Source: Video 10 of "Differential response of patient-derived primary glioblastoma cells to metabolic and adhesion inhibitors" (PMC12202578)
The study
The authors grow primary stem-like cells from tumour regions that differed in 5-ALA fluorescence at surgery (strong core, weak rim, non-fluorescent margin). They test a FAK inhibitor (GSK2256098) and Gboxin, an inhibitor of the mitochondrial F0F1 ATP synthase, using viability assays and time-lapse imaging.

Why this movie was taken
It follows one culture after Gboxin was added. The label reads Patient A, N2 (non-fluorescent), post Gboxin treatment. Cells sit on soft PDMS (shear modulus about 1.5 kPa) coated with extracellular matrix. The dose was chosen around the IC50 for the line or somewhat above; the exact value for this movie is not given here. Single greyscale transmitted-light view, no fluorescent marker. The methods state one image every 10 min for 48 h, which fits the 288 frames; no clock is printed. The white scale bar has no printed length.

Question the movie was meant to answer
How do the shape, attachment, survival and division of these cells behave during exposure to Gboxin?

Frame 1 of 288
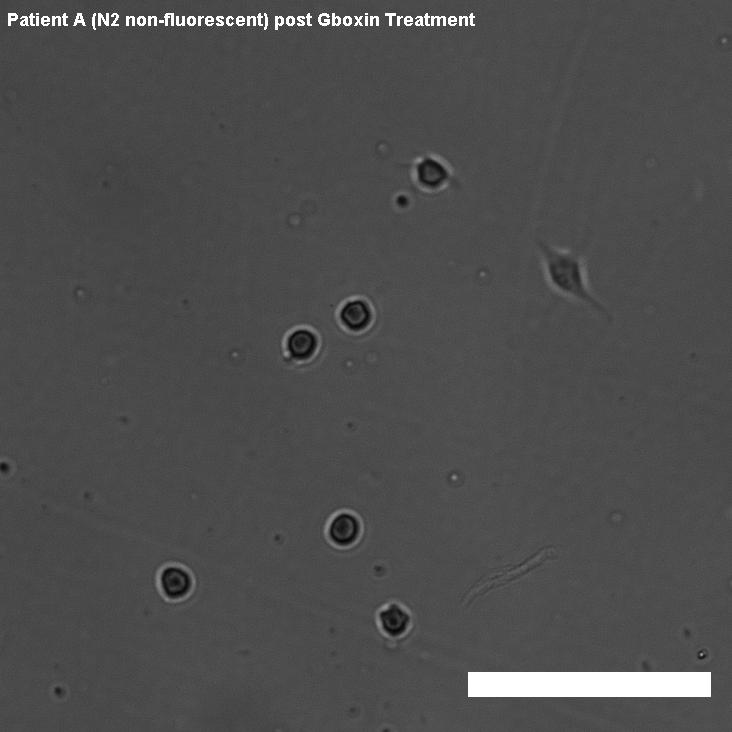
These are patient-derived glioblastoma stem-like cells from the non-fluorescent tumour margin, living sparsely on soft, matrix-coated PDMS. To spread, such cells bind matrix through integrins, signal through FAK and pull with actomyosin on their adhesions, all of which costs ATP. Mitochondria supply part of that ATP through the F0F1 synthase, driven by the proton gradient across their inner membrane. Gboxin blocks this enzyme. In other work it accumulates in glioblastoma mitochondria because their membrane potential is high, while glycolysis can partly cover the loss. The movie therefore asks whether these cells can keep their adhesion, shape, division and survival when oxidative ATP production is impaired.

At the start, attachment is very uneven. Of seven cells, only one is clearly spread, a flat, low-contrast body drawn into tapering processes at opposite ends. The other six are compact and refract light strongly, so they stand tall with little contact area. Two of these, the uppermost and the lowest, have angular outlines, and the uppermost seems to hold short, thin extensions, probably weak anchorage points.

Rounding alone does not mean death. Recent seeding, weak traction on a soft substrate, or early drug stress could each explain it, and without a pre-drug frame none can be excluded. No cell is visibly dividing or fragmenting.

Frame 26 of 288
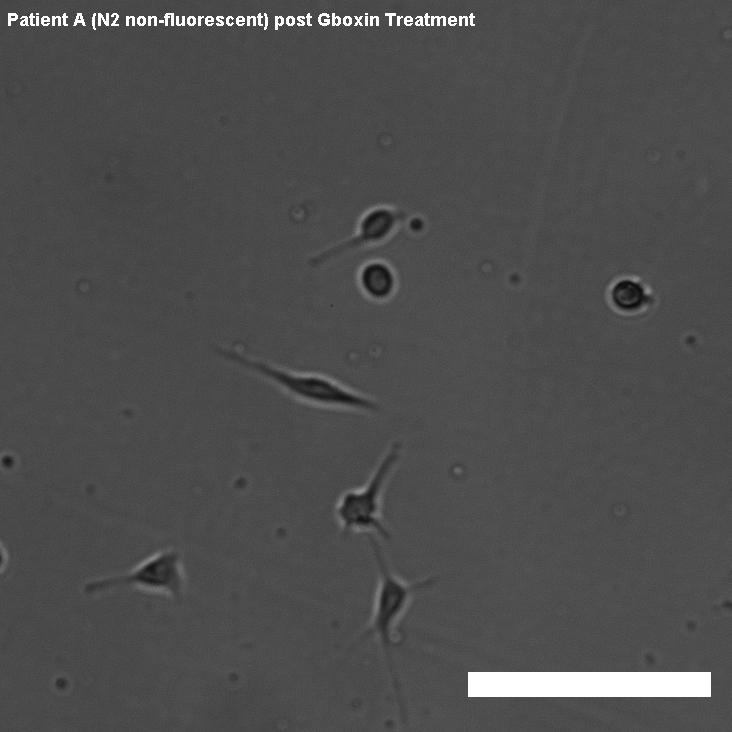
Over about four hours the cells build adhesions and polarise, so early Gboxin exposure has not stopped actin-driven spreading. Four of the six compact cells have drawn out into spindle or multipolar shapes, and the uppermost extends one long process from a still-rounded body, which rules out death for those cells. Glycolysis or residual synthase activity probably covers the ATP cost, though the drug may also not yet have taken full effect.

Spreading is staggered and reversible. The left cell of the central pair flattened within 40 minutes, passing through a pale, thin stage, then became a migrating spindle. The cell below extended two processes, withdrew into a ball, and extended again, suggesting adhesions that fail under load. The pair's other cell turned briefly angular but is round again.

The originally spread cell shows the cycle most clearly. It rounded within 20 minutes of the start, flattened again within another 20, and stayed a spindle for about three hours before rounding a second time. The initial rounding need not therefore come only from recent seeding, and a separate recording of this patient's untreated N1 culture shows similar rounding and respreading. Mitotic entry or detachment could explain the second rounding; no division or clear blebbing decides it.

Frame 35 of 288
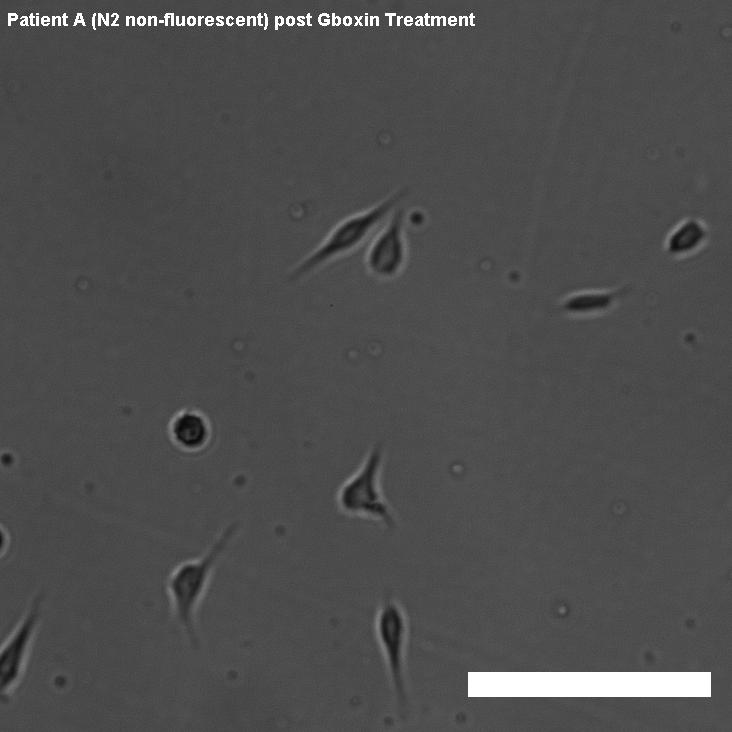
The cell at the far right, whose second rounding was unresolved, was in mitosis, so early Gboxin exposure has not blocked cytokinesis. It is one ball with small surface protrusions at first, probably blebs from high cortical tension. About 50 minutes after rounding it has become two touching bodies. The daughters elongate about 40 minutes later, then move apart by the current frame, so both had energy to rebuild adhesions. These times are close to a division in this patient's untreated N1 culture, filmed separately. The mother may already have been committed to division before the drug acted, so this says little about later cycles.

The central spindle cell shortens, re-extends, then retracts both processes within about 20 minutes. It is now a ball that has shifted position, implying weak anchorage. Mitotic entry and adhesion loss both remain possible.

Elsewhere spreading continues: the remaining round cell of the central pair flattens into a teardrop, and its upper neighbour becomes bipolar. The lower-left cell withdraws its old process and builds others in new directions, so its polarity is still being remodelled. Another elongated cell migrates in at the lower-left edge.

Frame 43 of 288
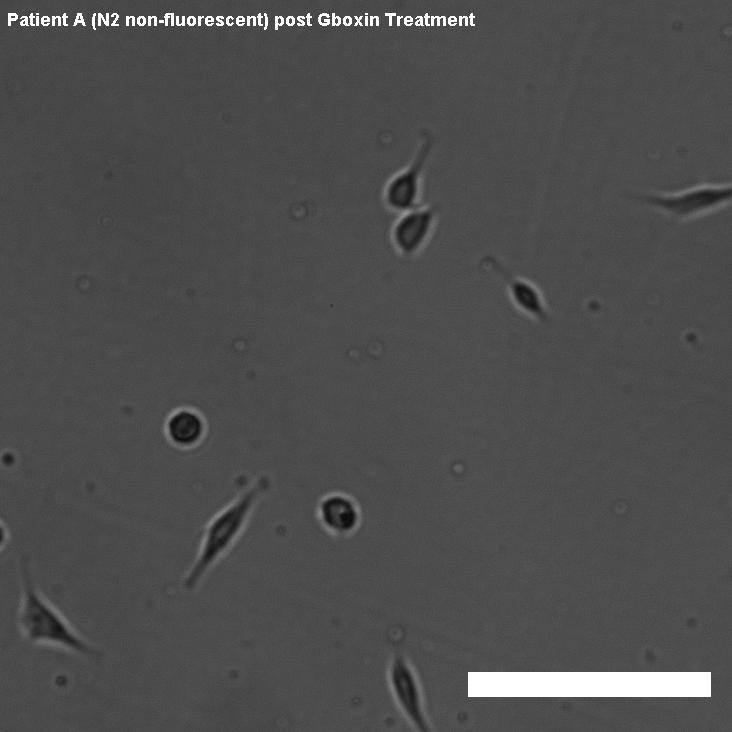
The attached cells are still repeatedly making, loading and releasing adhesions, so about seven hours into the recording contractility and actin remodelling remain powered. The lower-left spindle shows a migration cycle: its body advances while the trailing tail stretches for roughly 30 minutes, then the rear splits into short retraction points and pulls in, leaving a compact spindle. Its neighbour from the edge swaps its old axis for a broad triangular shape with a new process.

Rounding is often reversible. The right-hand daughter of the earlier division becomes a ball, blebs or protrudes, then respreads into a long spindle within about 40 minutes. The upper pair shorten and end up touching, with the upper one keeping a process.

Two cells remain round. The older ball has stayed smooth and undivided for at least 80 minutes, so mitosis, possibly prolonged, and lost adhesion both remain open. The multipolar central cell becomes bipolar, then withdraws its last process and rounds; the same two causes apply. Neither shows fragmentation, so death is not established.

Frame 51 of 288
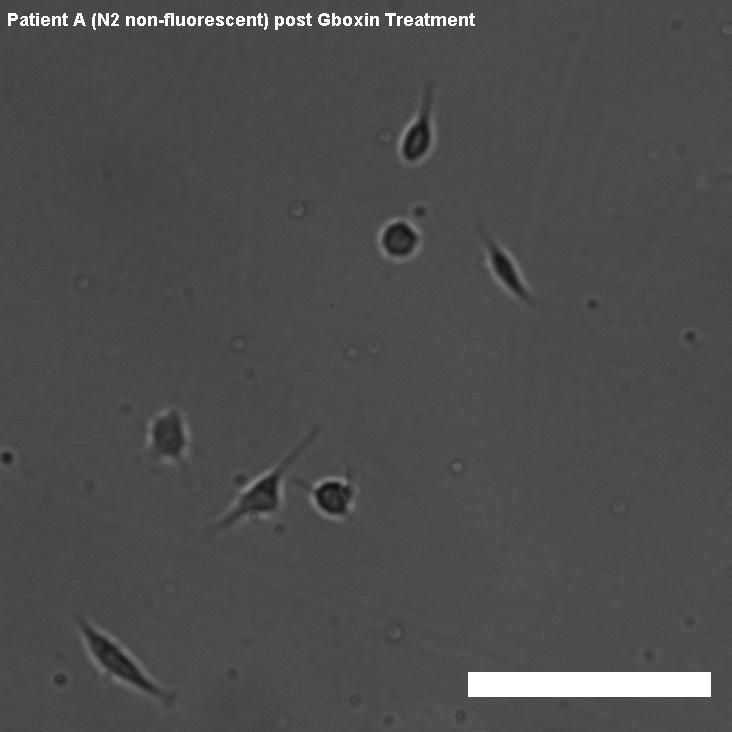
The cells still cycle between adhesion and release about 8.3 h into the recording, so Gboxin has not visibly stopped actomyosin-driven movement. The central spindle stretches for about 30 minutes, then its rear lets go within one 10-minute step and its body jumps toward the leading end. It re-extends within 30 minutes and becomes triangular.

The smooth ball to its left loses its refractile rim within 20 minutes and turns flat and pale without dividing. Three other cells passed through the same pale, thin stage in the first three hours and then built processes, so reattachment is the likeliest reading. Its short protrusions keep changing, which fits. Exit from mitosis without cytokinesis could also return it to the substrate; membrane failure is unlikely.

The neighbouring ball puts out a process, withdraws it, then forms several thin projections. This makes lost adhesion with failed respreading likelier than mitosis.

The upper pair separates as the upper cell migrates away; the lower one rounds as contact breaks, so detachment or mitosis is possible. Cells at the right and bottom edges migrate out of view, so their disappearance is not death.

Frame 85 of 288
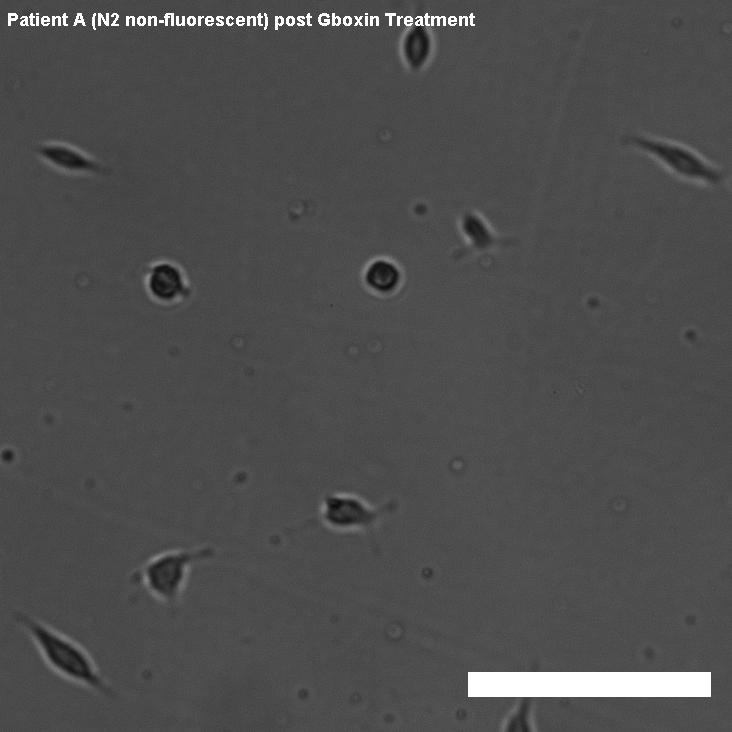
About 14 hours into the recording, the cells can still recover adhesion, so Gboxin has not caused visible collapse of energy-dependent shape control. The pale cell to the left respreads, turns multipolar and migrates as a spindle, so its flattening was reattachment. It has just rounded within about 10 minutes into a knobbly ball, from detachment or mitotic entry.

The two central cells spend hours rounded, then flatten and extend short processes without visible division. One kept a thin tether for much of that time, which favours lost adhesion over mitosis, although mitotic slippage remains possible for the smooth one. The right spindle of the upper group compacts and only now re-extends.

The lower-left cell rounds with blebs, respreads within about an hour, and later blebs and elongates again. Its blebbing is therefore reversible cortical contraction, not death.

One upper cell has stayed nearly round for over five hours, sometimes angular, and probably weakly anchored. No division is clear here; the added cells include arrivals across the edges, so their number does not measure proliferation.

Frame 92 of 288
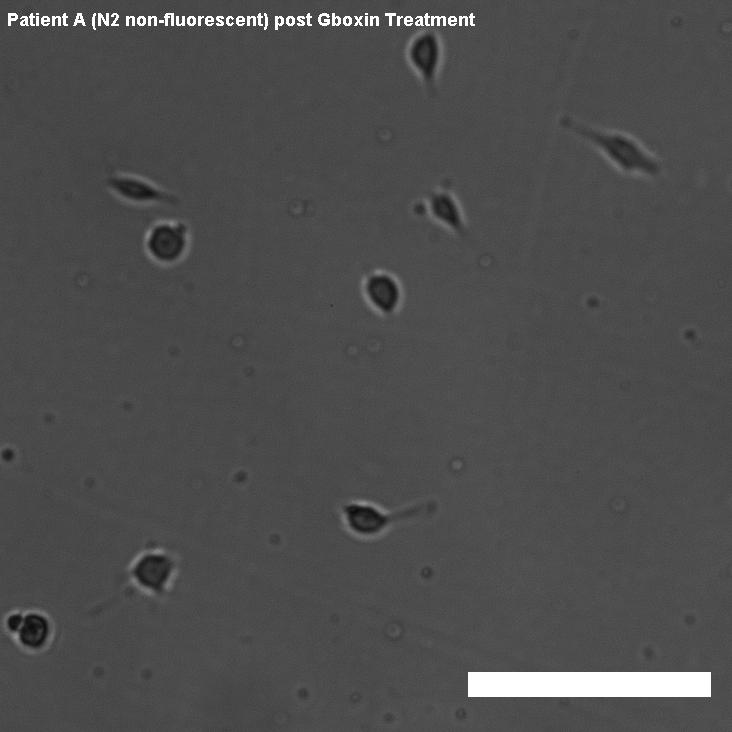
About 15 h into the recording, the cells still have enough energy to move, but some hold their adhesions only briefly. The lower-left cell stretches to its longest, then loses its trailing hold and collapses toward its upper-left end within about 20 minutes, becoming a ball with a large, dark bleb. That sequence suggests contraction outpulling adhesion, with membrane bulging from a pressurised cortex. Division is unlikely, as the two bodies are very unequal and formed too fast. Early apoptosis remains possible, although lower-left blebbing reversed before.

The knobbly left ball repeatedly changes a bud, elongates slightly and shifts upward, so it is active but not respread. The long-rounded upper cell turns angular, then tapered, without anchoring a lasting process.

Other cells repolarise. The lower-central cell gives up its left process while lengthening the opposite one, and its body follows. The right spindle compacts, turns triangular and re-extends as it moves inward. No division or clear death occurs.

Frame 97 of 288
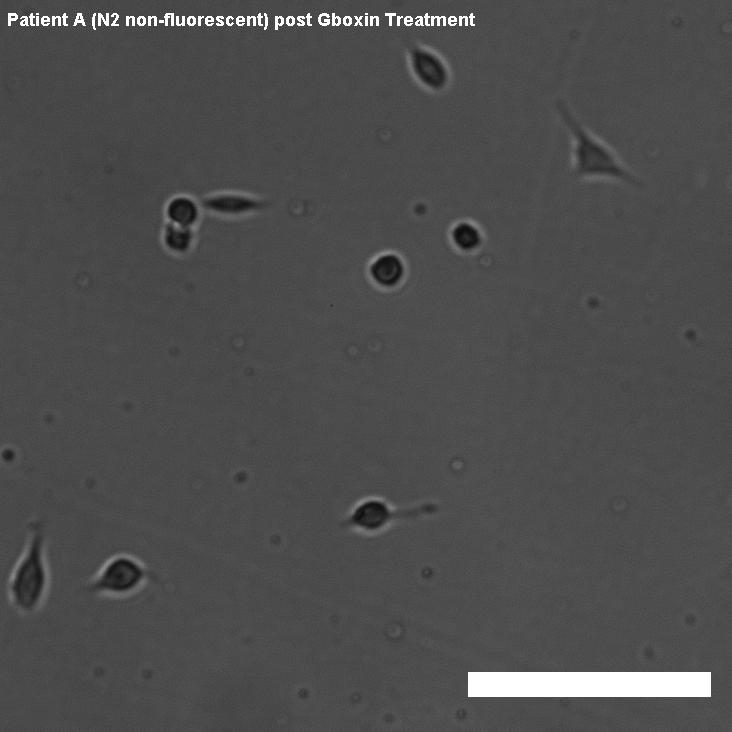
One cell has probably completed division nearly 16 h into the recording, stronger evidence than the first division that cells under Gboxin can still power mitosis. The left ball becomes smooth for about 30 minutes, then turns within one 10-minute step into two blebbing bodies of similar size, still touching now. Its earlier buds were therefore probably mitotic cortical activity, not failed respreading. It had been round for about two hours, against about 50 minutes before the first division, so mitosis may have been slow. Blebbing death is less likely but not excluded until both bodies respread.

The lower-left cell forms several large blebs, then reabsorbs them and becomes a spindle within about 30 minutes, so early apoptosis is ruled out there.

The small cell above the central one retracts to a compact ball within 10 minutes and keeps budding; lost adhesion or early death could explain this. The dark body beside it had already lain there for hours, so this cell did not shed it now. The central cell briefly elongates, then rounds, from detachment or mitotic entry.

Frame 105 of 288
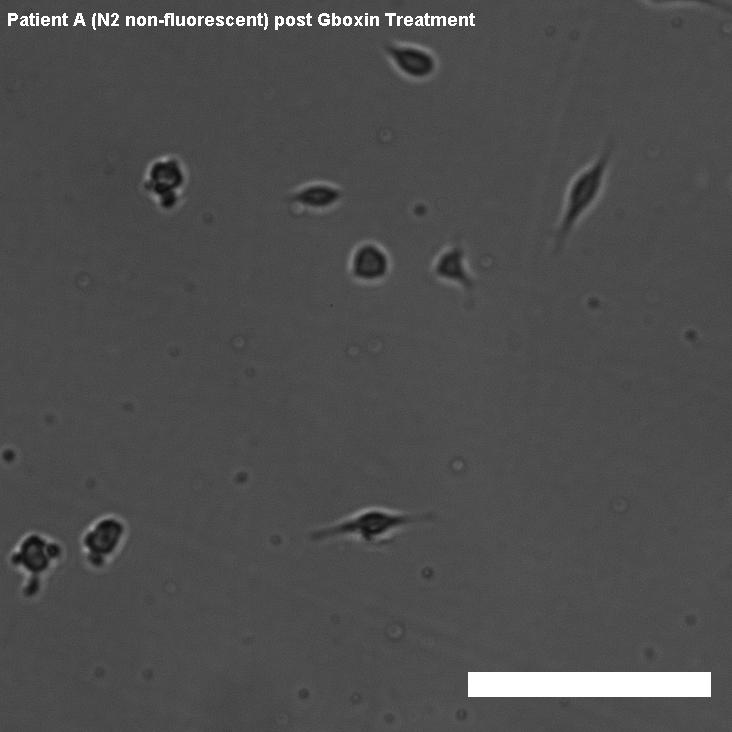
Vigorous cortical blebbing now involves three cells about 17.3 h into the recording. It probably reflects myosin contraction driving cytoplasm through weak points in the cortex, and so still needs ATP. The edge spindle at lower left stretches long, then collapses into a many-lobed ball within about 10 minutes. Its neighbour rounds, puts out and reabsorbs a bleb over about an hour, then splits into unequal lobes. Reversible contraction after lost anchorage, the start of apoptosis and, for the neighbour, cytokinesis all remain possible, since blebbing has reversed before in this area.

The two bodies of the left ball stay rounded: one is smooth while the other breaks into changing smaller lobes, and neither has respread after more than an hour. Blebbing daughters still fit, because in this patient's untreated N1 culture, filmed separately, a new daughter pair also blebbed, then spread one after the other within 40 to 80 minutes. Recovery here is slower, so early apoptosis or failed division is not excluded.

The small cell by the centre respreads within 30 minutes, excluding the early death I had considered. The central ball flattens, tapers, then compacts without dividing, favouring weak adhesion over mitosis. The lower-central cell becomes bipolar, and the right cell repolarises into a spindle.

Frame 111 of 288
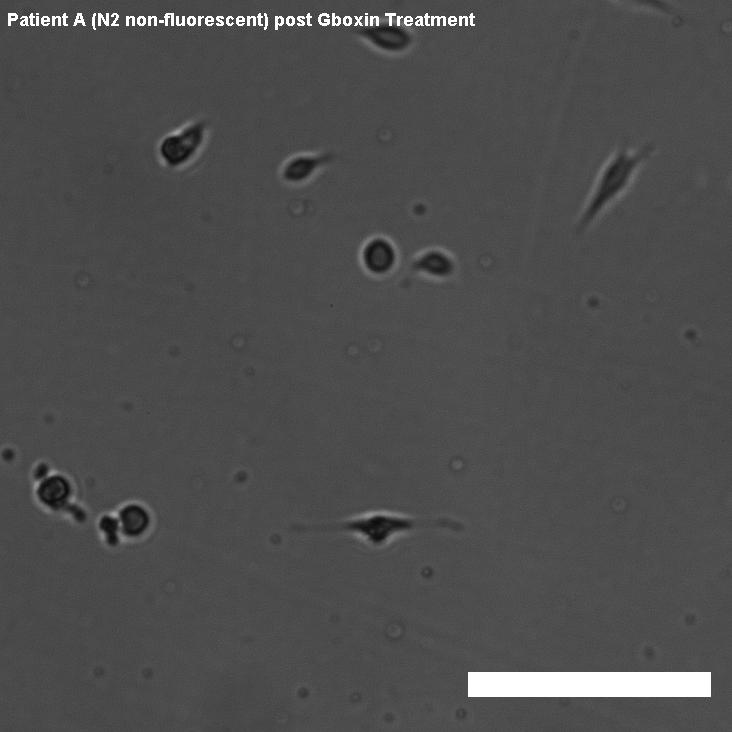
About 18.3 h into the recording, the edge cell at lower left shows that vigorous blebbing is not yet a commitment to death. Its lobed ball sprouts points and respreads into a spindle within about 20 minutes, so the apoptosis I left open did not follow. It keeps a tapered process for another half hour, then collapses into a blebbing ball within 10 minutes. Contractility is therefore intact, but its anchorage is short-lived. Its neighbour stays round with a changing cluster of blebs and does not respread, so early apoptosis remains possible there.

The left ball's lobes change from unequal to two similar bodies, then form a round part joined to a tapering end. This renewed spreading weakens early apoptosis, but one cell reabsorbing large blebs and two overlapping daughters both fit.

The small upper-central cell rounds for about 40 minutes, then respreads into a teardrop. The central ball becomes smoother, from detachment or possible mitotic entry. The lower-central spindle lengthens both processes while its body barely moves, suggesting lasting adhesions at both ends.

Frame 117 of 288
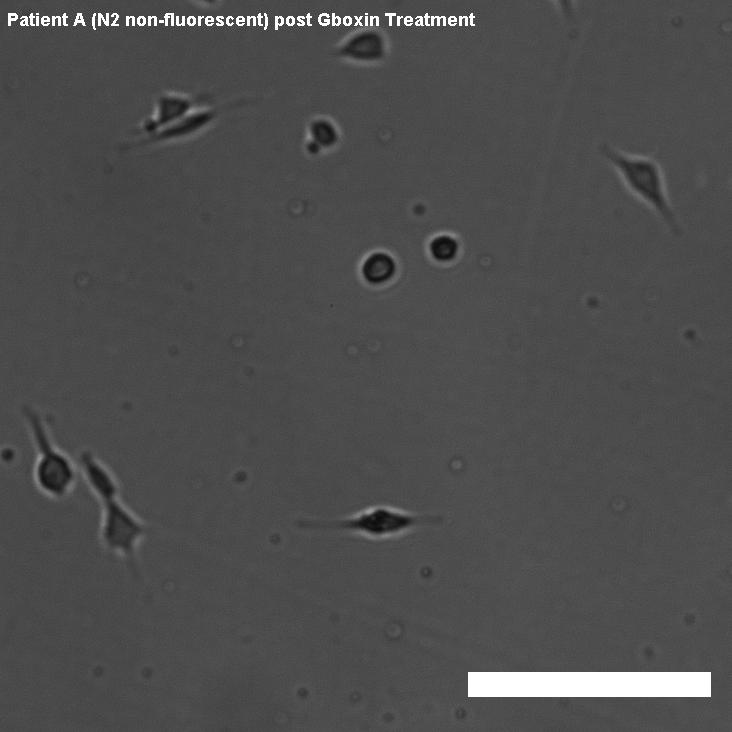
About 19.3 h into the recording, Gboxin-exposed cells are still completing division, followed by slow respreading. The left ball keeps one part round while a spindle draws out beneath it, about three hours after the furrow, and within another 30 minutes the round part flattens too. Two separately anchored cells now lie side by side, so two overlapping daughters fit better than one blebbing cell; a hidden incomer is unlikely, as none was seen arriving. The first division's daughters respread within about 40 minutes, so these may have had less energy or weaker adhesion, though one pair cannot show which.

The lobed cell at lower left resolves within about 20 minutes into two round, touching bodies. Both then elongate end to end, arguing against apoptosis and suggesting daughters of unequal size, though abscission is not resolved. The edge cell beside it absorbs its blebs and extends a process.

Adhesion elsewhere remains short-lived. The upper cell rounds, stretches into a long spindle, then collapses into a budding ball within 10 minutes. The central ball's right neighbour rounds and stays so; detachment or mitotic entry could explain it. The right spindle repolarises through a triangular stage.

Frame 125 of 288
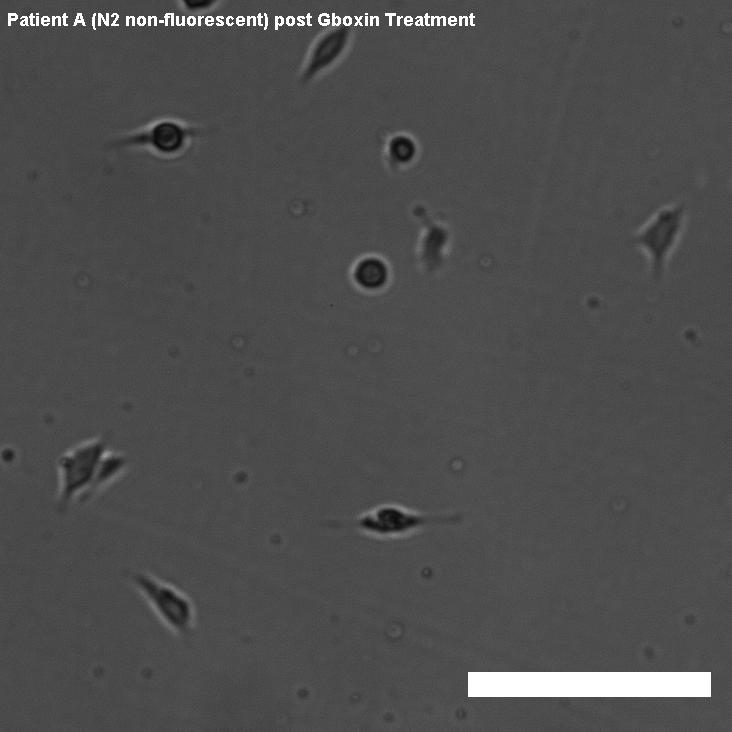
About 20.7 h into the recording, cells still round, bleb and respread within an hour, so Gboxin has not removed the energy for contraction or adhesion. The right-hand spindle collapses into a lobed ball within 20 minutes, sprouts points and is spread again about 40 minutes later. The central ball's right neighbour ends over an hour and a half as a ball by flattening into a triangle without dividing, which favours lost adhesion over mitosis. The central ball only tapers before rounding again, and the small upper cell alternates between spread and round, so both remain weakly anchored.

At lower left, one member of the end-to-end pair migrates away alone. The other probably joined the blebbing edge cell, because that cluster flattens into a large and a small body; this supports completed abscission.

The upper-left daughters lie for a while as two touching spindles, then one rounds up over its spread sister, so they now appear as one ball with a process on either side. The earlier separate outlines make loss of hold by one daughter far likelier than re-merging.

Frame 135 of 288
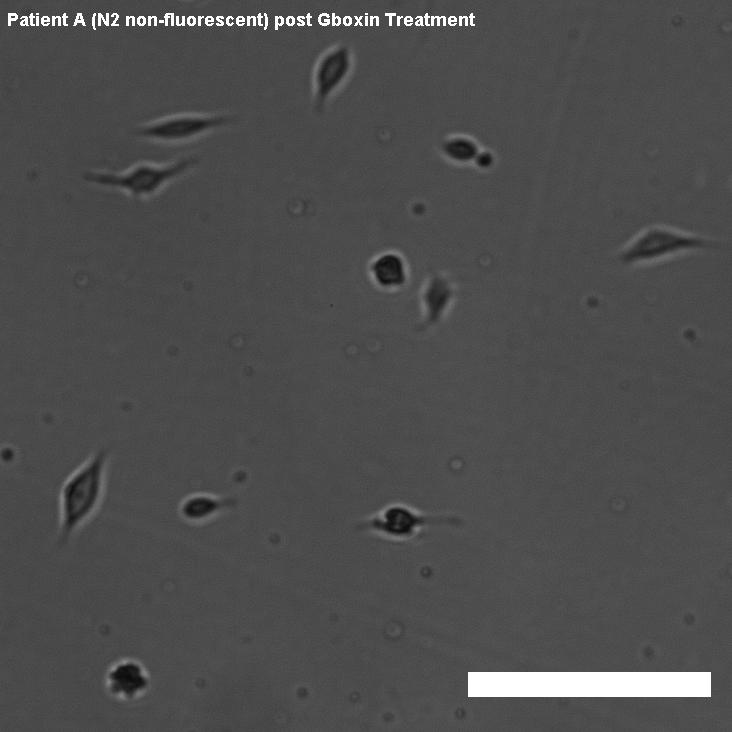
The two upper-left daughters separate, which confirms that their division was completed; the recording is now at about 22.3 h. The ball slides off its spread sister within 10 minutes and lies beside it as a separate round cell. It spreads, rounds again for about half an hour, and is now bipolar, so both cells can power adhesion and polarity under Gboxin.

The lower-left cluster also separates. Its small cell rounds and buds against its larger neighbour, then migrates away and becomes teardrop-shaped, further supporting completed abscission. The cell below stretches, rounds within 10 minutes, respreads, and has now collapsed into a many-lobed ball. Earlier blebbing reversed here, so this is not yet evidence of death.

The central ball stays smooth, then turns angular without dividing; cortical remodelling or early respreading is likely. The small upper cell keeps switching shape and ends with a round bud. The lower-central cell keeps its right process while its left shortens, and its body compacts without moving away, probably held by lasting adhesions.

